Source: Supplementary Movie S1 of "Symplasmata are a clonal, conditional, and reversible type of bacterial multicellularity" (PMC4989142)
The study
The authors examine symplasmata, multicellular clusters of bacterial cells inside a shared capsule, made by the leaf-colonizing bacterium Pantoea eucalypti strain 299R. In culture, symplasmata occur alongside solitary cells. The study looks at how they form, how they are built and which genes are involved.

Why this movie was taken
It follows a symplasmatum after a change of surroundings. A one-week-old symplasmatum from liquid culture was put on the surface of a 1% agarose gel made with M9 minimal medium plus glucose and casamino acids (a nutrient source), and kept at room temperature. No mutant, added drug or fluorescent marker is mentioned. The image is a single greyscale panel that looks like phase contrast, in which bacteria appear dark and edges may have bright halos. The movie has 49 frames; no clock or scale bar is visible in the frames seen, and the frame interval is not given. The related figure covers a period of hours.

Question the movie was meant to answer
What happens over time to a symplasmatum and the cells in it when it is placed on a fresh nutrient surface?

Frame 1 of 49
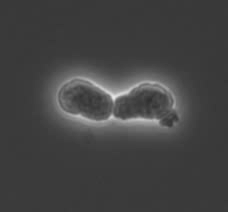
A symplasmatum is a community of *Pantoea eucalypti* cells held together by a shared capsule, probably rich in polysaccharide as in related enterobacteria. On leaves, where water and sugar come and go, such a wrapping could buffer the cells against drying, but it also confines them, so any growth inside must stretch the capsule, break it or stop. This one spent a week in liquid culture, where its cells had probably run short of nutrients and slowed or stopped dividing. Glucose and amino acids from the agarose can now diffuse to them, which tests whether they are still alive, whether they resume growth, and whether the capsule holds them or lets them go.

For now the community is compact and closed. Cells fill two lobes so tightly that single rods are hard to resolve, and a paler layer between the cell mass and the smooth outer boundary at the rounded far ends is probably capsule. The lobes meet at a narrow waist crossed by a lighter seam, so they could be one constricted symplasmatum or two pressed together. A small, ragged dark clump sits at the outer end of one lobe, beyond its smooth outline; it may be cells at a breach, attached outsiders or debris. One frame cannot show whether anything is growing.

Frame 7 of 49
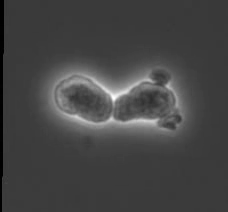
The symplasmatum has probably sprung a leak: cells appear to have been squeezed through a local gap in the capsule. The escape is abrupt. The shoulder of the lobe that already carried the ragged clump is intact through frame 3, then a rounded dark mass sits outside it in frame 4, joined at a narrow base, and changes little afterward. The pale layer beneath this shoulder becomes less distinct at the same step, which fits internal pressure yielding at a weak spot better than slow budding. A cluster drifting in from outside is less likely on a gel surface, but no cell is seen crossing.

The other lobe stays closed and swells slightly and steadily, its pale rim widening at the far end. Cell growth could supply the pressure, but so could water uptake by the capsule; no division is resolved. The older clump has loosened into distinct dark bodies, making living cells there more likely than debris.

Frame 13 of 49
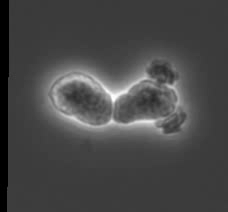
Cells keep leaving the breached lobe, and those outside now spread over fresh agarose, probably by leakage and growth together. A second, smaller discharge comes in frame 9: the dark cell core abruptly draws back from the lobe's outer end, leaving it pale and mottled, a dark strand joins the core to the shoulder mass, and both outside groups enlarge by roughly 15% at once, faster than in the neighbouring steps. Afterward the shoulder mass turns from a smooth, rounded bulge into a ragged cluster with projecting, rod-like edges from about frame 11, and the older clump broadens, with elongated bodies lying side by side. Direct access to nutrients and freedom from compression would favour growth here, but no single division can be followed. The lobe's outline does not collapse, so its capsule holds its shape while losing cells.

The closed lobe keeps extending at its far end, yet its cells do not fill the widening pale layer. That favours swelling of hydrated capsule material as at least part of the pressure, though growth elsewhere in the lobe may add to it. In frame 13 its rounded boundary first draws out into a small point, perhaps a weak spot starting to yield. No cells have emerged there.

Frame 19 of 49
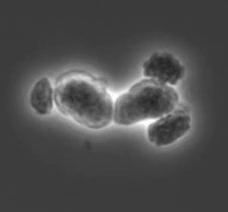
The capsule of the closed lobe has now ruptured at the tip that had begun to point, supporting the idea of a yielding weak spot. By frame 14 a cell mass lies outside, joined to the lobe by a thin dark neck; it enlarges again by frame 15, then grows only slowly. Such a burst is too fast for division alone, so stored pressure probably drove cells through a narrow opening. The tip draws back and rounds up, yet the lobe keeps its pale layer and most of its cells, suggesting elastic recoil and a small, perhaps resealing, hole.

The other lobe probably vents too: the older clump roughly doubles between frames 14 and 15, making a breach there more likely than mere attached outsiders. Afterward all three outside groups widen gradually, as expected if released cells are dividing, although continued leakage could contribute. In frame 19 the capsule outline loosens on the first-named lobe's shoulder near the waist, possibly another weak spot.

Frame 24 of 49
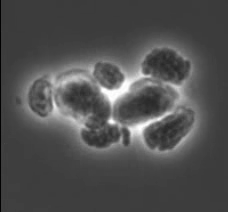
The tip-ruptured lobe keeps failing at new places, so its first opening did not relieve the pressure for good; continued cell growth or capsule swelling probably rebuilt it. The loosened shoulder near the waist was a weak spot: by frame 20 a compact cell mass lies outside it, then enlarges only slightly. A larger break follows on the lobe's opposite side, also near the waist. The capsule rim there is smooth through frame 23, but in frame 24 cells spill out in a ragged mass still continuous with the interior, beside a short rod, probably one cell or a dividing pair. The cell core inside has narrowed, fitting partial emptying.

The two earlier masses from this lobe stay smooth-edged, perhaps still coated in capsule material, whereas the newest shows individual cells at once. The other lobe's two outside groups keep widening steadily without another burst, which favours division over leakage as the main source of their growth.

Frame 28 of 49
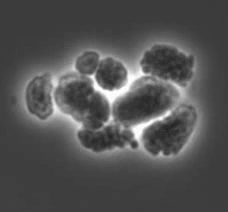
The tip-ruptured lobe appears to seal a breach, rebuild pressure and vent again. After the burst near the waist, a thin pale border separates the lobe from the spilled cells through frame 27, fitting elastic closure of the hole. A seam also becomes clear inside the lobe, setting off a waist-side block of cells; it may be an internal capsule wall or a fold, so this lobe is perhaps not one open sac.

In frame 28 a small, pale-rimmed mass suddenly sits outside the far side of the capsule, and the wide pale layer beneath it sinks, as expected if pressure was released there. In the same step the neighbouring shoulder mass rounds up and enlarges, the seam blurs, and the border with the spilled cells becomes indistinct, so several outlets may have leaked together.

The shoulder mass has become lumpy with cells, so any coating there was temporary. The spilled cells now spread around the short rod, and the other lobe's outside groups widen slowly, still favouring division.

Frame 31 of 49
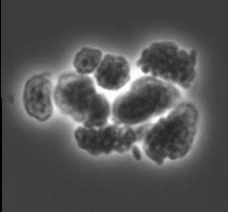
The other lobe has now probably leaked again, so it too still holds pressure. In frame 30 a small grey mass abruptly appears between its waist-side flank and the neighbouring outside groups, and the lobe's cell core is narrower, with a clearer pale layer along that flank. The new mass is paler than the packed cells, so it may be mostly capsule material carrying few cells. No opening is seen, and cells pushed over from the adjacent groups could also explain it. The lower outside group extends outward in the same step, perhaps displaced by the arriving material.

Elsewhere release gives way to slow expansion. The small mass that emerged in frame 28 enlarges gradually and shows a dark centre inside a pale rim, like the tip mass, suggesting that some cells leave still wrapped in capsule. By contrast, a short body beside the spilled cells, a dot through frame 30, lies as a separate rod in frame 31. Such a quick change fits a cell tipping flat better than growth, and suggests it is no longer firmly held.

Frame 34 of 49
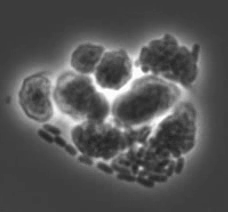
Cells are now leaving as individuals, the first large-scale dispersal in this movie. The lower outside group of the second lobe pushes out a small point through frame 33; by frame 34 that edge has opened into a loose sheet of separate rods, too many in one step to come from division. A single file of rods also reaches around the spilled cells to the tip mass. Its smooth curve suggests cells held at the edge of a thin liquid film, probably carried by fluid released with them. Swimming is possible but not resolved, and in other work this strain alone formed a smooth-edged colony on soft swarming agar rather than swarming (PMC11058625). The sheet lies mainly beside this group and replaces its lower edge, so the group is the likeliest source, though the spilled cells may contribute.

At the tip-ruptured lobe, a dark neck joins the waist-side block to the spilled cells in frames 32 and 33, and by frame 34 that border is indistinct, so this breach may be open again. The fading of the internal seam adds little support, because focus is softer over most of the field in frame 34. Both lobes still keep dense cores, so release remains partial. The pale-rimmed tip mass keeps widening gradually.

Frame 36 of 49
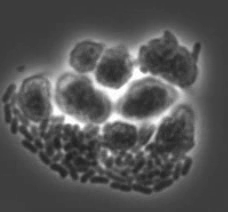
The spilled cells near the waist now disperse as individuals, extending the shift from leaking clumps to a mobile sheet. In frame 35 their packed mass only loosens along its outer edge; by frame 36 much of it has become separate rods that merge with the earlier sheet, while the single file has advanced around the tip mass. One step is too short for division to supply so many rods, so whatever held them together probably gave way. A small particle beside the tip mass is displaced as the rods arrive, which fits an advancing liquid film or pushing by cells, though swimming remains possible.

The second lobe probably discharged in the same step: its dark core shrinks by nearly 30%, its largest single loss so far, and the pale layer around it widens. The tip-ruptured lobe's core shrinks little then, but the lobe has rounded up with a continuous pale border toward the waist, as if its breach closed again. A compact, pale-rimmed block now lies below the waist, beside the second lobe; it could be material newly expelled from that lobe or a remnant of the spilled mass. The tip mass's dark core enlarges and shifts toward the sheet, without clearly opening.

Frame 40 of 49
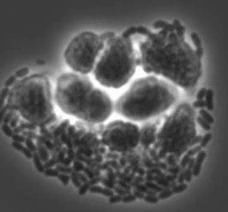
Single-cell release now reaches nearly every outside group. The sheet keeps advancing fairly steadily, with rods lined along its edge, so division could add to the spread alongside movement from the older masses. Movement clearly dominates beside the second lobe's lower group: one isolated rod appears there in frame 37, others trail below it in frame 38, and by frame 39 a loose cluster has formed, too quickly for growth. Swimming or flow in a thin liquid film could carry them.

That lobe's upper group, long cohesive, starts to fray. A curved body, probably one or two cells, bridges to the shoulder mass in frame 38, and the outer edge separates into rods by frame 40. The rod on its flank lengthens gradually, good evidence for growth.

The file has rounded the tip mass, whose upper rim persists. Cells increasingly fill the shoulder mass and the mass released in frame 28, suggesting growth inside residual capsule. The tip-ruptured lobe's internal seam returns, favouring a lasting partition or fold, while both lobes retain dense cores.

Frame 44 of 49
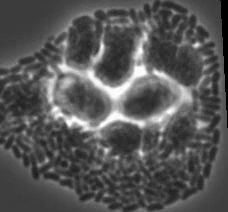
The community is shifting from scattered outlets to one nearly continuous colony around two still-enclosed lobes. The second lobe's upper group frays first: by frame 41 rods fan from its outer edge and a row caps the shoulder mass. Rods then line up side by side along that lobe's flank, joining the upper and lower groups by frame 42. Division of single cells can now be followed: the lengthening rod on the upper group's flank is two cells in frame 41, and the rod first isolated in frame 37 is about half as long again by frame 43 and pinched at its middle in frame 44. Growing cells pushing against neighbours and the film's edge probably pack the ranks, with movement adding more.

The tip mass holds its rim through frame 43, then bursts into separate rods by frame 44, supporting the idea that it was a capsule-wrapped packet. The colony edge leaps outward beside it while most other measured parts of the margin advance little, so this is a local release, too fast for division alone. Rods now also reach the mass released in frame 28, whose rim has largely gone after cells bulged toward the shoulder mass.

The first lobe's internal seam looks weaker in frames 41 and 44, but the whole field is in softer focus then, so this is no evidence of venting. Both lobes keep dense cores, so their capsules still retain many cells.

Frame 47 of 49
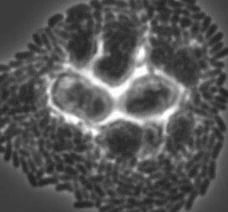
The released cells are now driving the community outward as a growing colony, while the two capsules lose ground as its centre. A division completes in plain view: the outlying rod that was pinched in frame 44 is two separate cells in frame 45. The edge advances gradually over all three steps, and rods beside the second lobe's upper group splay outward, perpendicular to the margin. That crowding fits division behind them, though continued leakage may add cells. Inside the sheet, rods become harder to resolve, perhaps because crowded cells tilt or overlap, with softer focus contributing in frame 47.

The second lobe probably loses pressure again: its pointed end persists through frame 46, then draws back in frame 47, when its core also becomes about a fifth smaller, narrower and uneven, more than the softer focus would explain. In the same step, the small mass on its waist-side flank turns pale around a dark centre; it may have received capsule material, but focus could produce that ring and no opening is seen.

The first lobe's far rim is ragged in frame 45 but continuous by frame 47, fitting another reclosure. Its core is now patchy and smaller, suggesting partial emptying, but both lobes persist. The block below the waist stays cohesive and slowly enlarges.

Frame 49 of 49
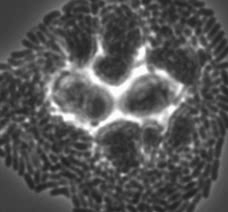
The second lobe may be venting once more, now through its pointed far end. Its core stays at the smaller size reached in frame 47. By frame 49 the core is drawn back from that end, and a grey channel interrupts the bright rim there and reaches toward the outside cells. A fold in the capsule could look similar, and no cell is seen crossing. The first lobe keeps its seam, with the waist-side compartment now its darkest part, but its far rim is again less distinct, so the reclosure may be incomplete.

The block below the waist, long cohesive, has slowly enlarged and by frame 49 extends into the surrounding rods, as growth or fresh input would do. The margin meanwhile advances in crowded ranks of rods, probably pushed mainly by division.

By the end, fresh nutrients have turned a closed cluster into a spreading colony, probably through repeated leaks, dispersal and growth rather than one collapse. Both capsules persist and still hold cells; whether those remain viable is not shown.

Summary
A symplasmatum confines *Pantoea* cells within a shared capsule. On fresh nutrients, growth and perhaps capsule swelling probably raise internal pressure until weak spots yield. The frame interval is unknown, so times are frame numbers.

The community starts as two packed lobes with a small clump outside one (frame 1). A cell mass appears abruptly beside that lobe in frame 4, and more cells probably follow in frame 9. The other lobe's end draws to a point in frame 13, and a mass lies outside it by frame 14. Further masses appear around frames 20, 24, 28 and 30, while the lobes keep dense cores, so release is stepwise. The second lobe's core then shrinks by nearly 30% in frame 36 and by about a fifth in frame 47.

Released groups first stay cohesive and enlarge; the larger ones double in roughly 13–16 frames between about frames 15 and 33. Separate rods spread from frame 34, and more groups loosen through frame 40. The rim-bound tip mass opens by frame 44. One outlying rod lengthens by about half over frames 37–43 and is two cells by frame 45. Gradual expansion and crowded ranks at the margin fit growth driven mainly by division. By frame 49 a broad colony surrounds two smaller, patchy, but persistent lobes.

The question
The movie answers the question partly. It clearly shows that a symplasmatum on fresh nutrients does not stay closed: cell masses appear outside it (frames 4, 14, 24, 28), separate rods disperse (34–40), and a colony spreads around it (44–49). At least some cells were therefore alive and able to grow and divide after a week in culture. The capsule lobes neither dissolve nor empty completely.

The mechanism is less certain. Abrupt steps favour pressure-driven escape through local breaches, and in frame 24 the spilled cells are continuous with the lobe's interior, but no individual cell is followed across a breach. The outlying rod's growth is fast enough to account for the steady widening of the groups, but not for the sudden steps. Their shares of division, leakage and movement cannot be fully separated, and the fate of enclosed cells is unknown. This is also one symplasmatum, without a nutrient-free control.

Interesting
1. Capsules may leak and reclose repeatedly. A smooth pale border re-forms after the burst of frame 24 (frames 25–27), and the first lobe's far rim is ragged in frame 45 but continuous in 47, suggesting an elastic, perhaps self-sealing wall. Moderately sure of repeated release, less of resealing; changes in the internal seam are not used, because several coincide with softer focus. Test with labelled capsule, fast confocal imaging and a dextran excluded by intact capsule.

2. Some cells may leave in capsule-wrapped packets. The tip mass keeps a rim around a dark core (frames 31–40) before opening by frame 44, so symplasmata might propagate as smaller ones. Fairly sure of the rim, unsure of its composition. Test with capsule stain and transfer of isolated packets.

3. Cohesive groups switch to separate rods from frame 34, well after the first escape. Loss of residual matrix, motility or a spreading liquid film could explain this; this strain alone did not swarm on soft agar in other work (PMC11058625), which favours matrix loss or the film. Sure of the delay, unsure of cause. Compare flagellar and matrix-degradation mutants, vary gel wetness, and track cells at short intervals.

